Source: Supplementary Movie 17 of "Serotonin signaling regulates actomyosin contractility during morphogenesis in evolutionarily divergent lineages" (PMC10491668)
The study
The authors film living Drosophila embryos during germ-band (axis) extension, when the ectoderm lengthens along the anterior-posterior axis, and test how cell-surface receptors, including serotonin receptors and Toll receptors, relate to actomyosin in its cells. They also study chick embryos.

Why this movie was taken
It compares embryos injected with double-stranded RNA against Toll-2, Toll-6 and Toll-8 (bottom row, "Toll-2,6,8 RNAi") with controls (top row; probably water-injected, as in the methods). Left column: sqh::mCherry, the regulatory light chain of Myosin II. Right column: ANI-RBD::mNeonGreen, a sensor that binds active Rho1 (Rho1-GTP). Both are shown in grey. All embryos carry both markers. Spinning-disk imaging, 100X objective, probably a projection of apical planes. The printed clock (hr:min) runs from -00:05 to 00:20, about 1 min per frame; what time zero marks is not stated. Scale bar 10 µm. Embryo axes are not labelled.

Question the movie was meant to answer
Do the amount and distribution of Myosin II and of the Rho1-GTP sensor in ectoderm cells differ between control and Toll-2,6,8 RNAi embryos, and if so, where and when?

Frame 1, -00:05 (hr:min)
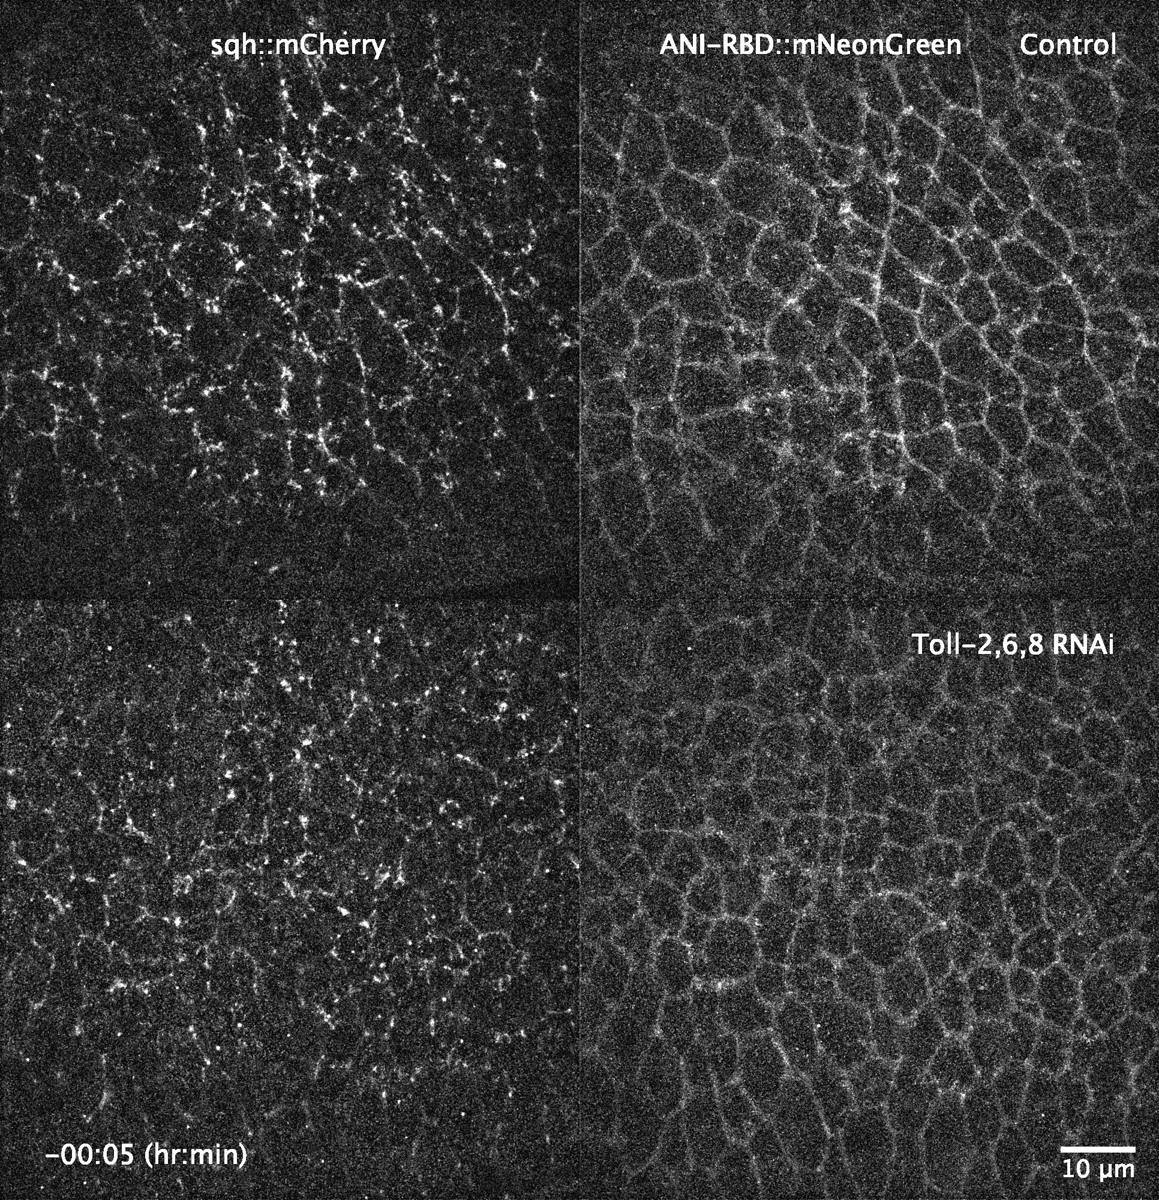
The ectoderm is an epithelial sheet in which cells lengthen the body axis by swapping neighbours. Each cell carries Myosin II in two pools, a pulsing medial-apical network and a junctional pool. From other work, the junctional pool is enriched on "vertical" junctions between anterior and posterior neighbours, which it shrinks [PMC9116419]. Rho1-GTP drives both pools by activating Rok, which phosphorylates the regulatory light chain (Sqh), and the ANI-RBD sensor reports where Rho1 is active. Toll-2, 6 and 8 are expressed in stripes across the axis and help cells sense which neighbours differ, so knocking them down tests whether these receptors set the level of Rho1 and myosin activity, its planar bias, or both.

Control cells have already polarised their actomyosin: Sqh forms dense clusters and broken lines that run across several cells along a shared direction, presumably dorsal-ventral, and the Rho1-GTP sensor is strongest on some of the same junctions. In the Toll-2,6,8 RNAi embryo, Sqh sits mostly in scattered puncta and short segments with few continuous cables, while the sensor outlines cells more faintly, by about a quarter, and with little shared direction. Junctional Sqh is only slightly lower and medial Sqh is no lower than in control. The early difference is therefore clearest in Rho1 activity and alignment, though with one embryo per condition, differences in focal depth, stage or expression could contribute.

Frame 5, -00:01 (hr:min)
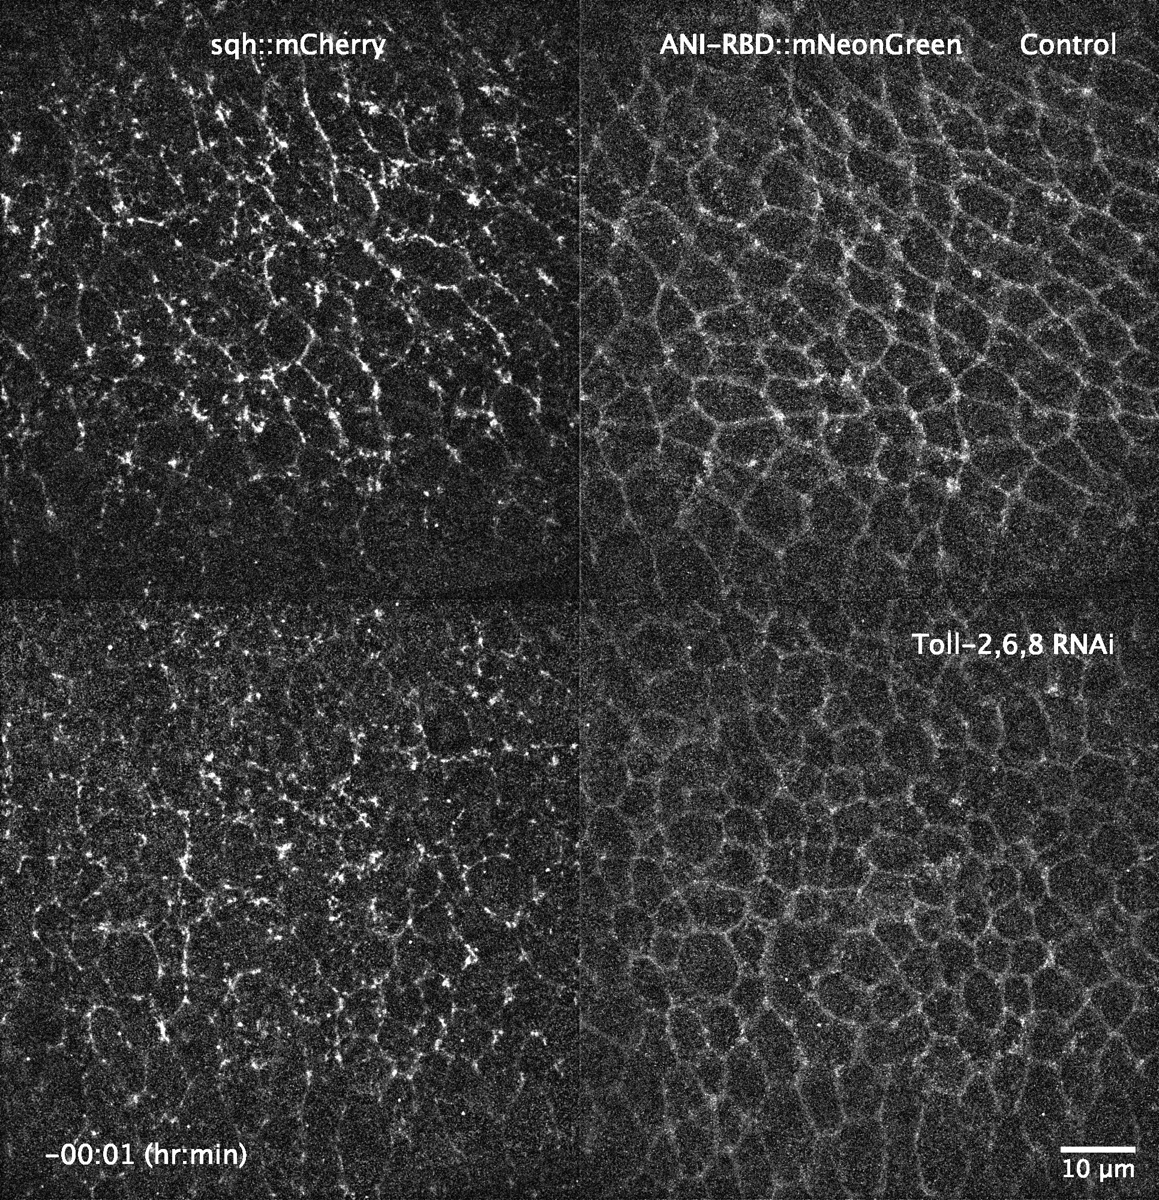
Control cells are moving Myosin II into longer junctional cables while their medial pool keeps pulsing. Sqh clusters appear and vanish within cells from one minute to the next, as expected for short-lived Rho1-driven contractions. By -00:01, more of the Sqh lies in thin lines that follow cell borders and run through several neighbours in the shared direction. Linking contacts this way probably lets cells pull together and shorten those borders. The sheet is already flowing, at about 2 µm per minute. The Rho1-GTP sensor still marks all borders, with local bright stretches that shift, and shows no overall rise.

The Toll-2,6,8 RNAi cells also gather some Sqh into junctional segments, including one line several cells long, so they can still build cables. However, these are sparser, another line runs roughly perpendicular, and puncta still dominate. Their sheet moves less than 1 µm per minute and their sensor stays fainter. This fits weaker Rho1 activation and planar bias, and perhaps slower tissue extension, although a delay in stage or a different position in the embryo could look similar.

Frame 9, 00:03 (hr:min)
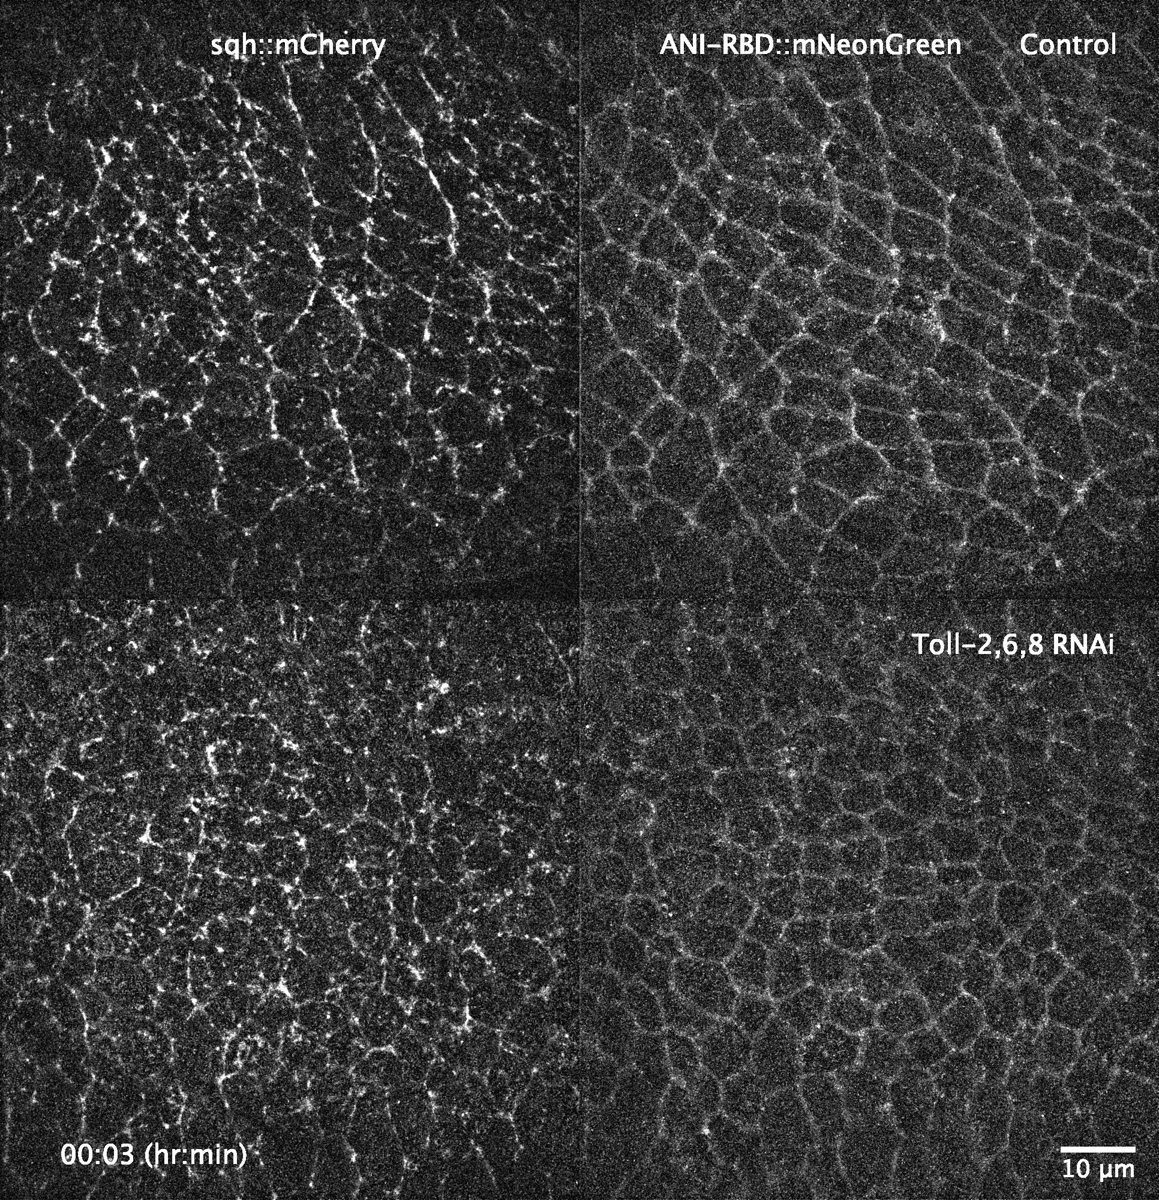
Control cells are joining their junctional Myosin II into supracellular cables while the sheet speeds up. By 00:03 several Sqh lines run roughly parallel across multiple cells, and parts of the same borders stand out with the Rho1-GTP sensor. Local Rho1 activity is probably sustaining these cables through Rok. Their straightness suggests tension, although only laser cuts could show it. Medial clusters still come and go each minute, so the pulsing pool persists beside the more stable junctional one. The tissue has flowed about 14 µm in four minutes, reaching 4-5 µm per minute, so partly different cells are in view and I cannot follow a complete neighbour exchange here.

Toll-2,6,8 RNAi cells also shift Sqh from scattered puncta onto borders, now with several broken lines sharing a direction. Their junctional Sqh has reached the control level, which supports the idea that polarity is weakened or delayed rather than absent, perhaps because knockdown is partial or other cues remain. Their sheet moves only about 1 µm per minute, and their Rho1-GTP sensor stays faint without a matching rise. The contrast with control has therefore closed for the amount of junctional Myosin II but not for the sensor or for tissue flow.

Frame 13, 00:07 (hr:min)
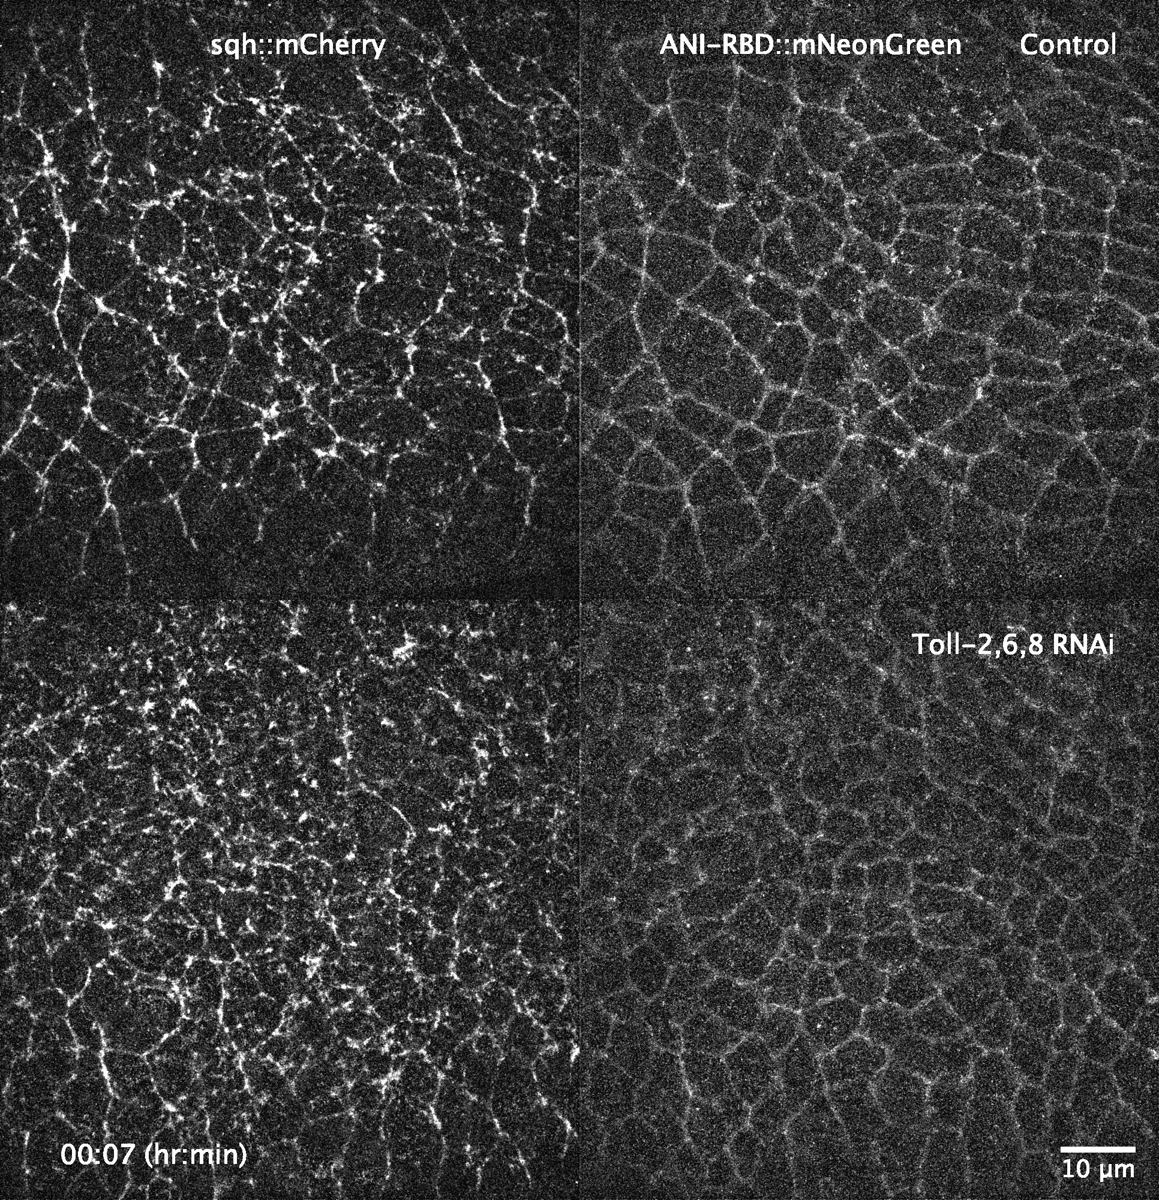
Control cells keep much junctional Myosin II in long cables while the sheet streams through the view. Sqh cables shift sideways, roughly across their own length, at 4-5 µm per minute, as germ-band flow should carry them. By 00:07, partly different cells are being compared, so I cannot claim that one cable matured. Two long cables flank a group of rounder cells with many medial Sqh clusters, so the shared direction weakens across the field and the balance between pools varies locally. The Rho1-GTP sensor marks the cables, but also other borders and vertices, so its bias is weaker than that of Myosin II.

Toll-2,6,8 RNAi cells gain Sqh steadily and now match control on junctions and exceed it medially, mostly as dense clusters and short, variously oriented segments; longer aligned cables appear mainly in one part of the field. Organisation, not amount, is what differs in Myosin II. Their sheet still moves only about 1 µm per minute, consistent with less effective cell exchange, though a later stage of extension in control could also contribute. Their sensor remains faint, with no matching rise. Low Rho1-GTP may still support medial pulses while failing to stabilise cables, although weaker sensor expression or focus could also explain the mismatch.

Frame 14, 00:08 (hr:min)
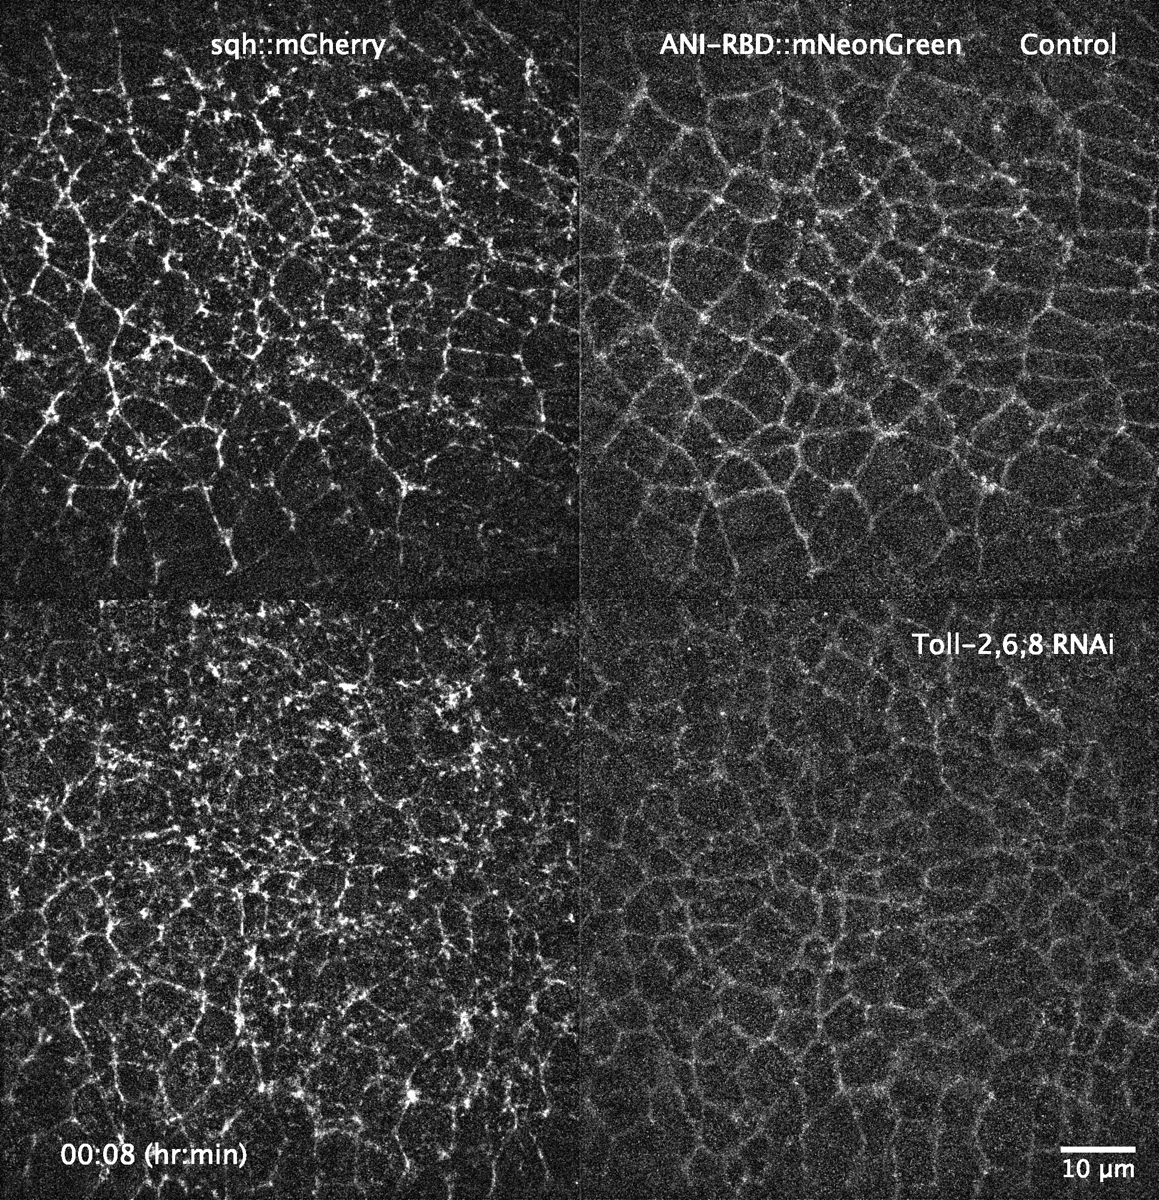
Control cells keep pulling through a cable that holds together while the sheet flows. The long Sqh cable and its matching Rho1-GTP borders move together by roughly 4-5 µm in one minute, so these are the same junctions being carried along. Medial Sqh changes faster: large clusters among the rounder cells thin out as others brighten, including one near a vertex. This contrast fits a junctional pool stabilised by sustained Rho1-Rok activity and perhaps tension, beside short-lived medial contractions.

Toll-2,6,8 RNAi cells still hold abundant clustered Sqh, with only a few short aligned cables, and their sheet advances about 2 µm. Two neighbouring borders now stand out in the sensor where Sqh also forms lines, so the knockdown sensor is faint but locally patterned. Rho1 probably still recruits myosin to junctions there, but on fewer borders or less strongly. One minute cannot show whether those cables last.

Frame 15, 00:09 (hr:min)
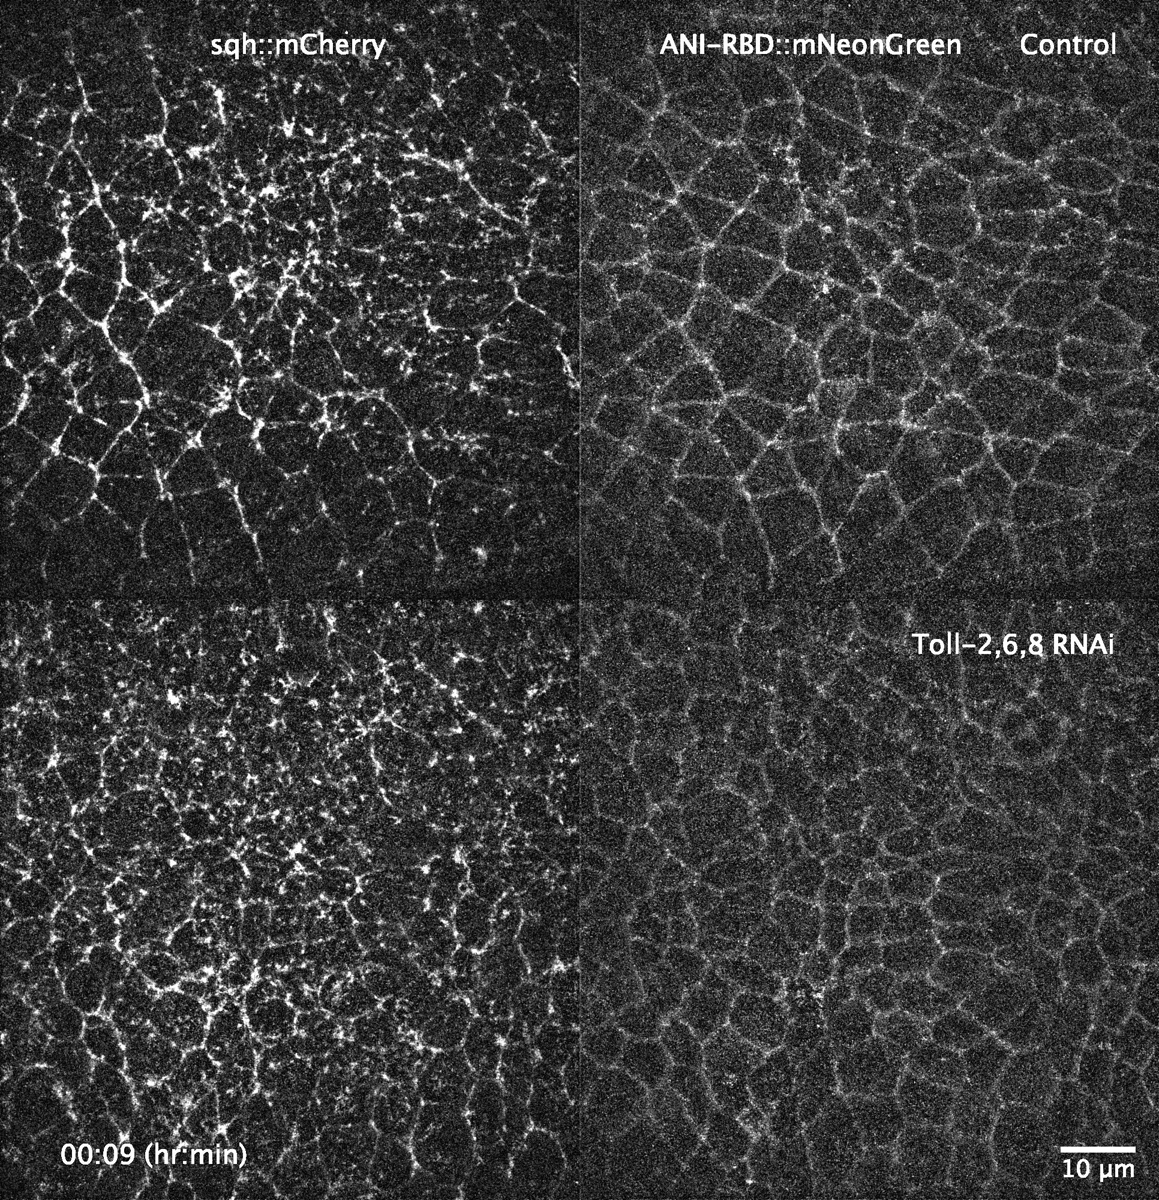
Control cells keep their cables intact while medial contractions turn over within a minute. The same long Sqh cable and the line of borders below it have drifted another roughly 4 µm together, so tissue flow is carrying persistent junctions. The pool is not uniform, though: one short border in the trailing lines has dimmed while its neighbour stays strong. Among the rounder cells, Sqh has regathered into new clumps, one with a spiky, aster-like outline, and sensor puncta accompany some of them. This supports local Rho1-GTP bursts driving medial myosin, besides its junctional role.

Toll-2,6,8 RNAi cells keep the paired borders with raised sensor signal seen a minute ago, and Sqh still marks that area, so some junctional Rho1 activity lasts at least this long. Beside them, a new patch of sensor puncta coincides with dense Sqh clusters. Rho1 can therefore probably still fire locally without these receptors at full level; what remains weaker is extended, aligned junctional recruitment.

